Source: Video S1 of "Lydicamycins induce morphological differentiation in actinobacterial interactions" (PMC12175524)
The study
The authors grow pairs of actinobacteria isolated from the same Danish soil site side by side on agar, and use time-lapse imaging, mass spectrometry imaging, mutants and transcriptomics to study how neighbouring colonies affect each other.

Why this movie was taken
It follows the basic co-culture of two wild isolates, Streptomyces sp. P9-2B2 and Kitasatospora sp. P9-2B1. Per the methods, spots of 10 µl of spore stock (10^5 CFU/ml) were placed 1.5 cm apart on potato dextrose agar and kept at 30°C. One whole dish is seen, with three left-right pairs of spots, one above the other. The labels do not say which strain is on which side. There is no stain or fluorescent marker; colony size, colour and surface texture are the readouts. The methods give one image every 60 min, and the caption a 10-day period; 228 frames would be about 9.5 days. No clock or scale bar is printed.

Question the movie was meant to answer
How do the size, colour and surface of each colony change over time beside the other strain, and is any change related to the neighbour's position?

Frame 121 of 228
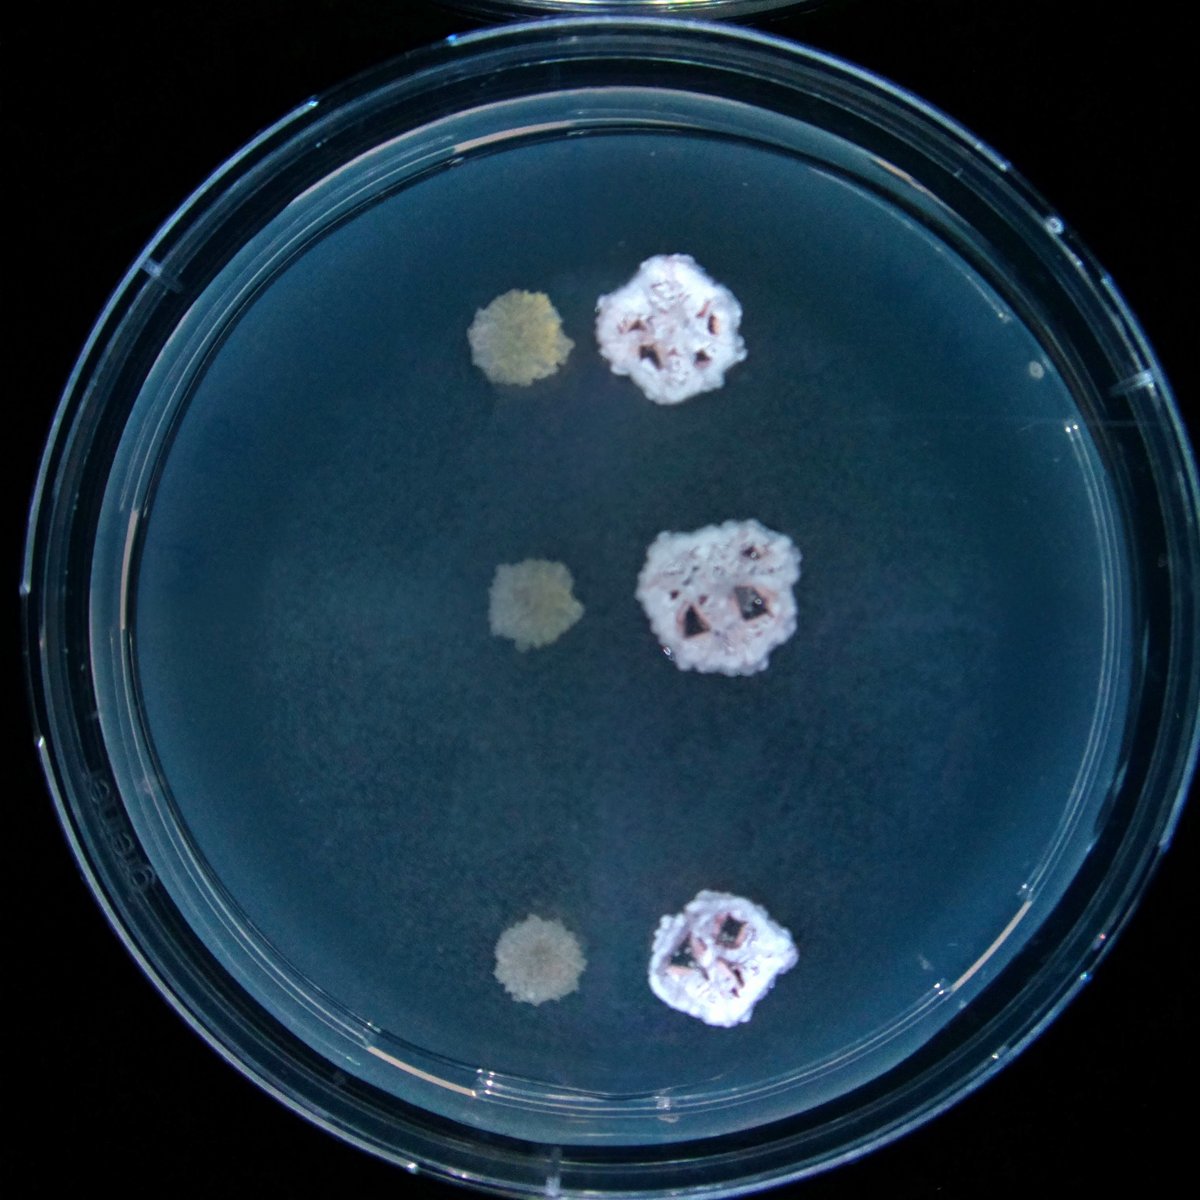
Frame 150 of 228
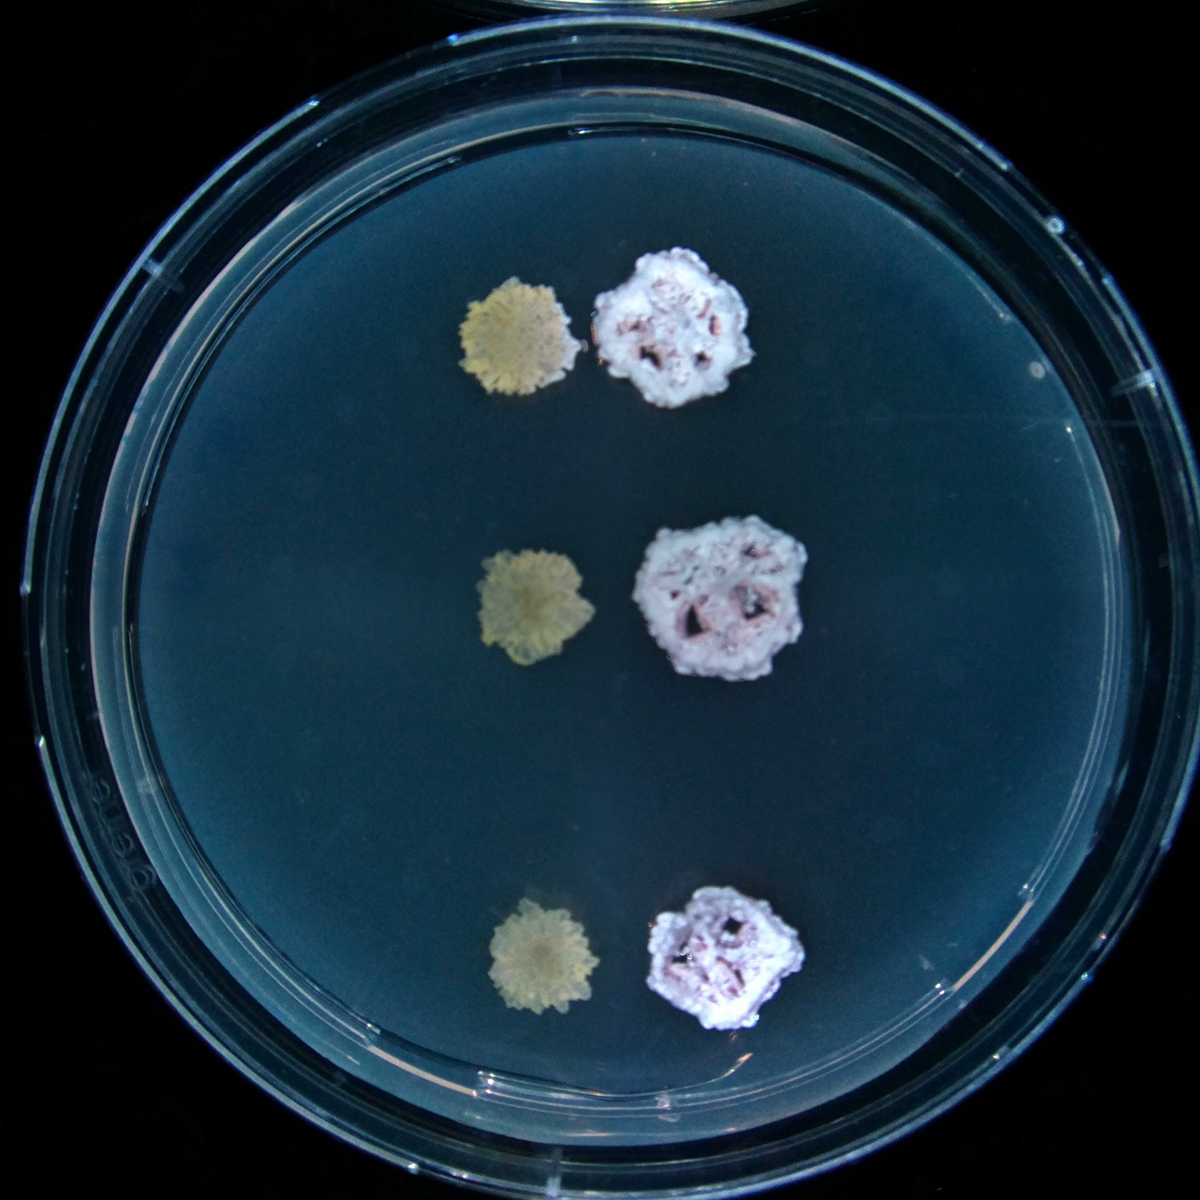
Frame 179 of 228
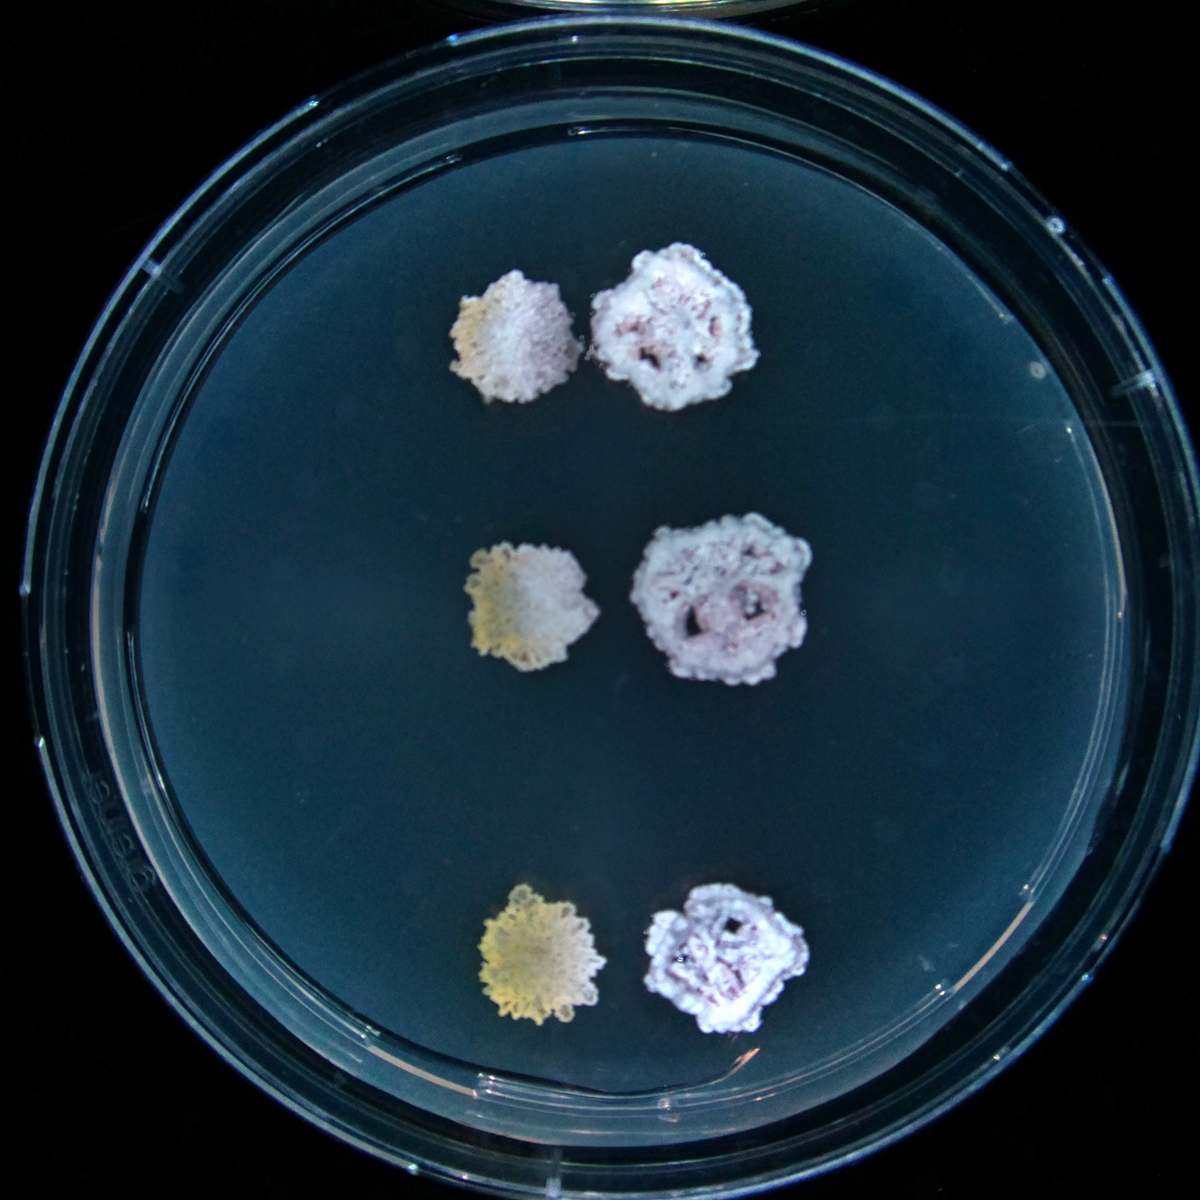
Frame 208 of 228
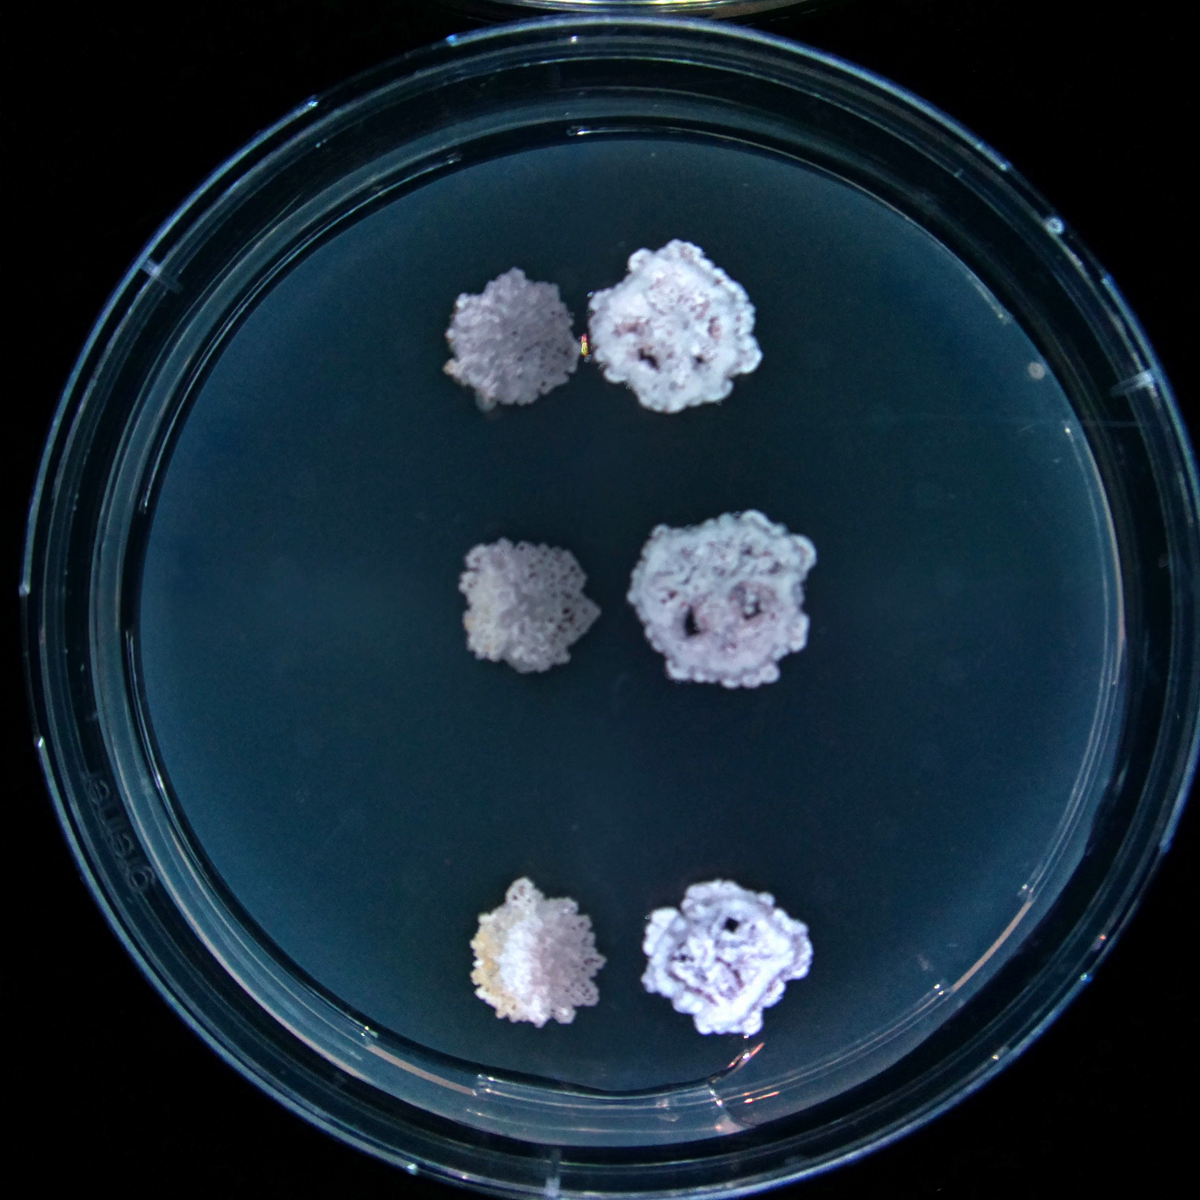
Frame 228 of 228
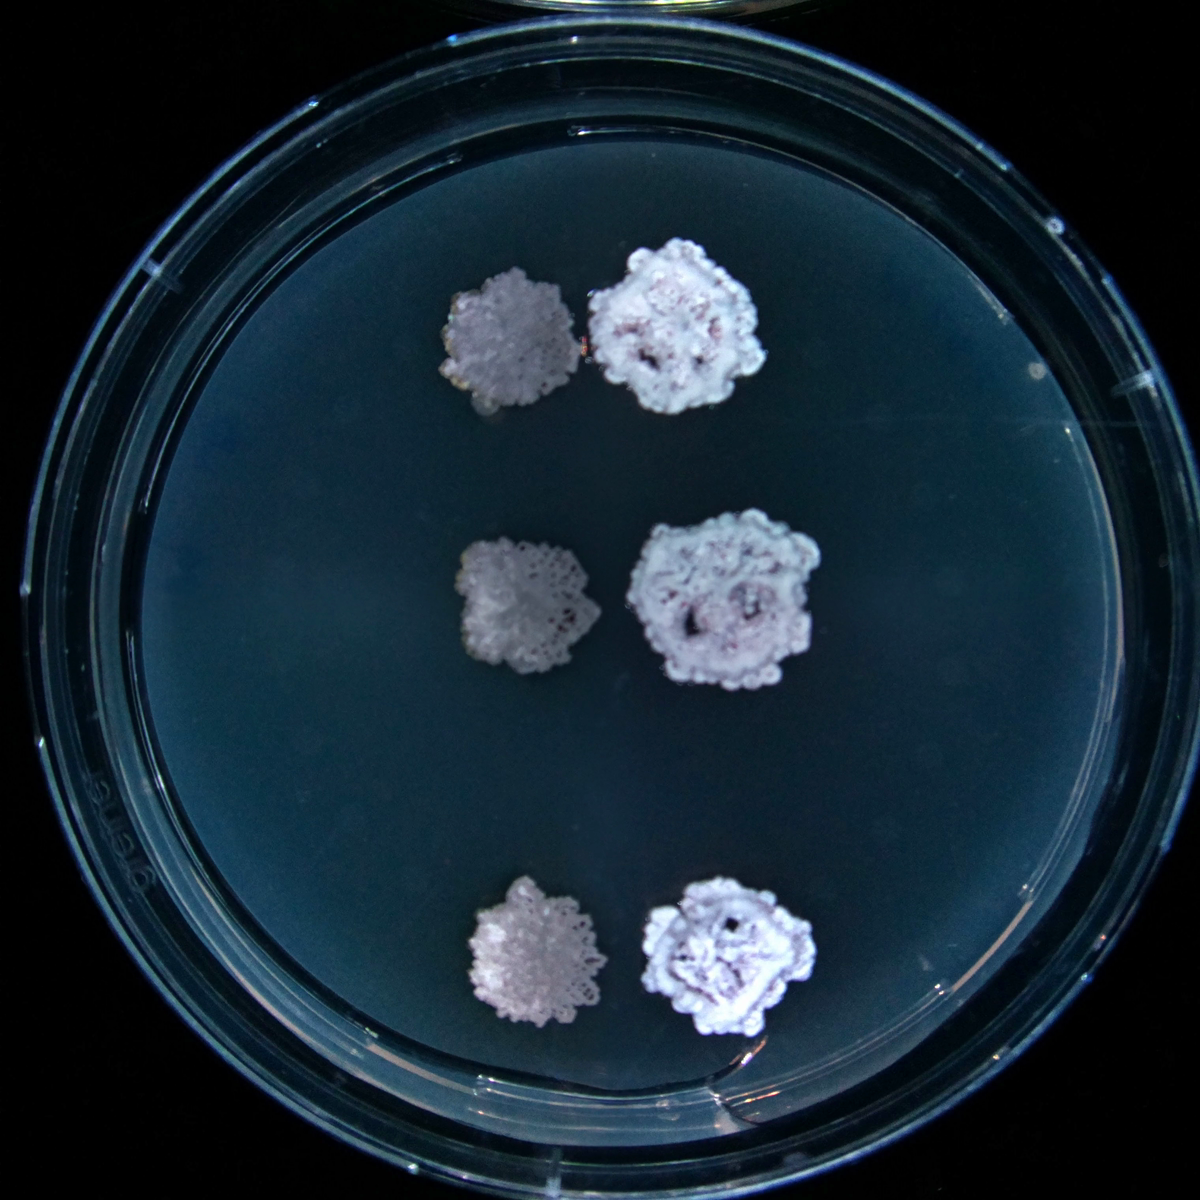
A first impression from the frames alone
Aerial cover is graded across the colony even where yellowing was nearly uniform, so the two steps seem separately controlled. Seen: the lower colony yellows with only about 10 h between near and far sides and looks almost evenly yellow by frames 150-163. Yet its pale cover takes roughly 40 h to cross (about frames 171-215), leaving a sharp pale/yellow split at frames 189-202. In the upper colony too, yellow crosses in about 20 h but pale cover takes about 40 h. Inference: if yellowing started a fixed timer, the pale front would keep the small lag of the yellow front. The larger lag suggests the partner's influence acts again, or at a higher threshold, on the aerial step. This weakens Note 11's idea that later steps simply run on schedule, and it fits the companion movie in which yellow appears without full aerial turnover.

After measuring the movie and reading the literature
White front lags more than yellow in late colonies
In the bacterial colony that changed last on its dish, yellow colour spread across within roughly 10 to 24 hours but the white fuzzy layer took about 31, a mismatch that was clear in only two of six colonies examined.

Two tests that the claim needs come first. Partner removal after yellowing cannot be done with these movies. The test that the first reader set, whether the yellow-to-white delay is the same near and far, came out mixed.

Kitasatospora P9-2B1 yellows, then whitens, from the side facing Streptomyces P9-2B2. The lower colony's sharp white/yellow split is real. Over that whole colony a fixed yellowness is reached with a 10 h near-to-far lag and the white half-rise with 31 h, and removing late-grown areas leaves this unchanged. In the older core it is 13 against 21 h. The direction of the observation is therefore confirmed for this colony. Its 40 h includes the rise time; by that measure core yellow takes 56 h and white 32 h.

The contrast depends on how yellow is timed, because far parts eventually become more yellow. Timed as half of each spot's own rise, the core lags are 19 and 21 h, no clear difference, and whole-colony lags 24 and 31 h. A threshold-free area test gives 14 h for both. The upper colony's mismatch, 26 against 40 h over the whole colony, disappears in its core (31 against 28 h); the middle colony is similar. There, late growth at the rim confounds the yellow timing.

Of six colonies in two movies, two show the mismatch by most measures (S1 lower, S2 top), two only with the rim, and two not at all. The two clear cases are those that yellowed last on their plates. Across all six the mismatch in the core follows lateness in rank order at two yellowness levels, more weakly with other measures. I noticed this after measuring, so it is a lead.

A strict timer started by yellowing is unlikely to be the whole story. The paper's figures show P9-2B1 yellow but not sporulating alone, beside a lydicamycin mutant and at 20 mm. In the mutant movie yellow rises nearly together on both sides without general aerial cover. I infer that late colonies yellow partly on their own, blurring that front, while whitening still follows the partner's lydicamycin, which lies on the changed side. Renewed sensing or a higher threshold remains possible and untested; S1 core delays of 44-49 h favour partial coupling.

The paper describes the order but I found no front timing. The nearest other work reports separate pigment and aerial waves in S. coelicolor.

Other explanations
1. One trigger and a fixed schedule after yellowing. FOR: in S1 the core half-rise delay is 49, 47, 44 h despite yellow onset differing by 29 h, with near-far change intervals including zero in 3 of 3. AGAINST: fixed-level excess in S1 lower and S2 top; delay 43, 31, 29 h in S2; yellow without aerial cover in monoculture and beside the mutant. About 0.15 as a strict rule.
2. Both steps follow the same partner gradient, the white one at a higher threshold or from renewed sensing. FOR: graded white front, lydicamycin gradient. AGAINST: 4 of 6 cores show parallel fronts within 5 h; does not by itself explain yellow without lydicamycin. About 0.2.
3. Measurement effect: slow yellow against fast white, plus rim growth and a far side that reaches higher peak yellow. FOR: vanishes with core half-rise and the area test in S1 lower; top and middle depend on the rim. AGAINST: survives the prior-presence filter in S1 lower (+20.4 h) and every mask in S2 top (+3.0 to +16.1 h). About 0.15 as the whole explanation; it explains part of the 40 h figure.

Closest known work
PMC12175524 (source, opened): same strains, ordered yellow/white/grey wave, and yellow without sporulation when lydicamycin is absent. Not there: timing of the two fronts.
PMC8262882 (opened in passages): S. coelicolor pigment-pathway and aerial-gene waves are separate, pigment first; a neighbour's iron capture blocks the aerial wave locally. Differs: reporters, waves from the colony centre, inhibition by the neighbour.
PMC8510531 and PMC13061897: seen only in search results.
Left as new: the measured lag comparison and its possible link to lateness.

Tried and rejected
My first draft called the mismatch not real, from core half-rise alone. Mask tests and fixed yellowness levels contradicted this and it was withdrawn. A yellow threshold set relative to the local start fails at the rim, where arrival of unpigmented colony already raises the signal. First kymographs missed the colonies; one script failed; blue-minimum and steepest-rise times were noisy. Gap to partner does not order the excess simply: S1 top 34, lower 64, middle 69 px; S2 lower 50, middle 60, top 79 px.

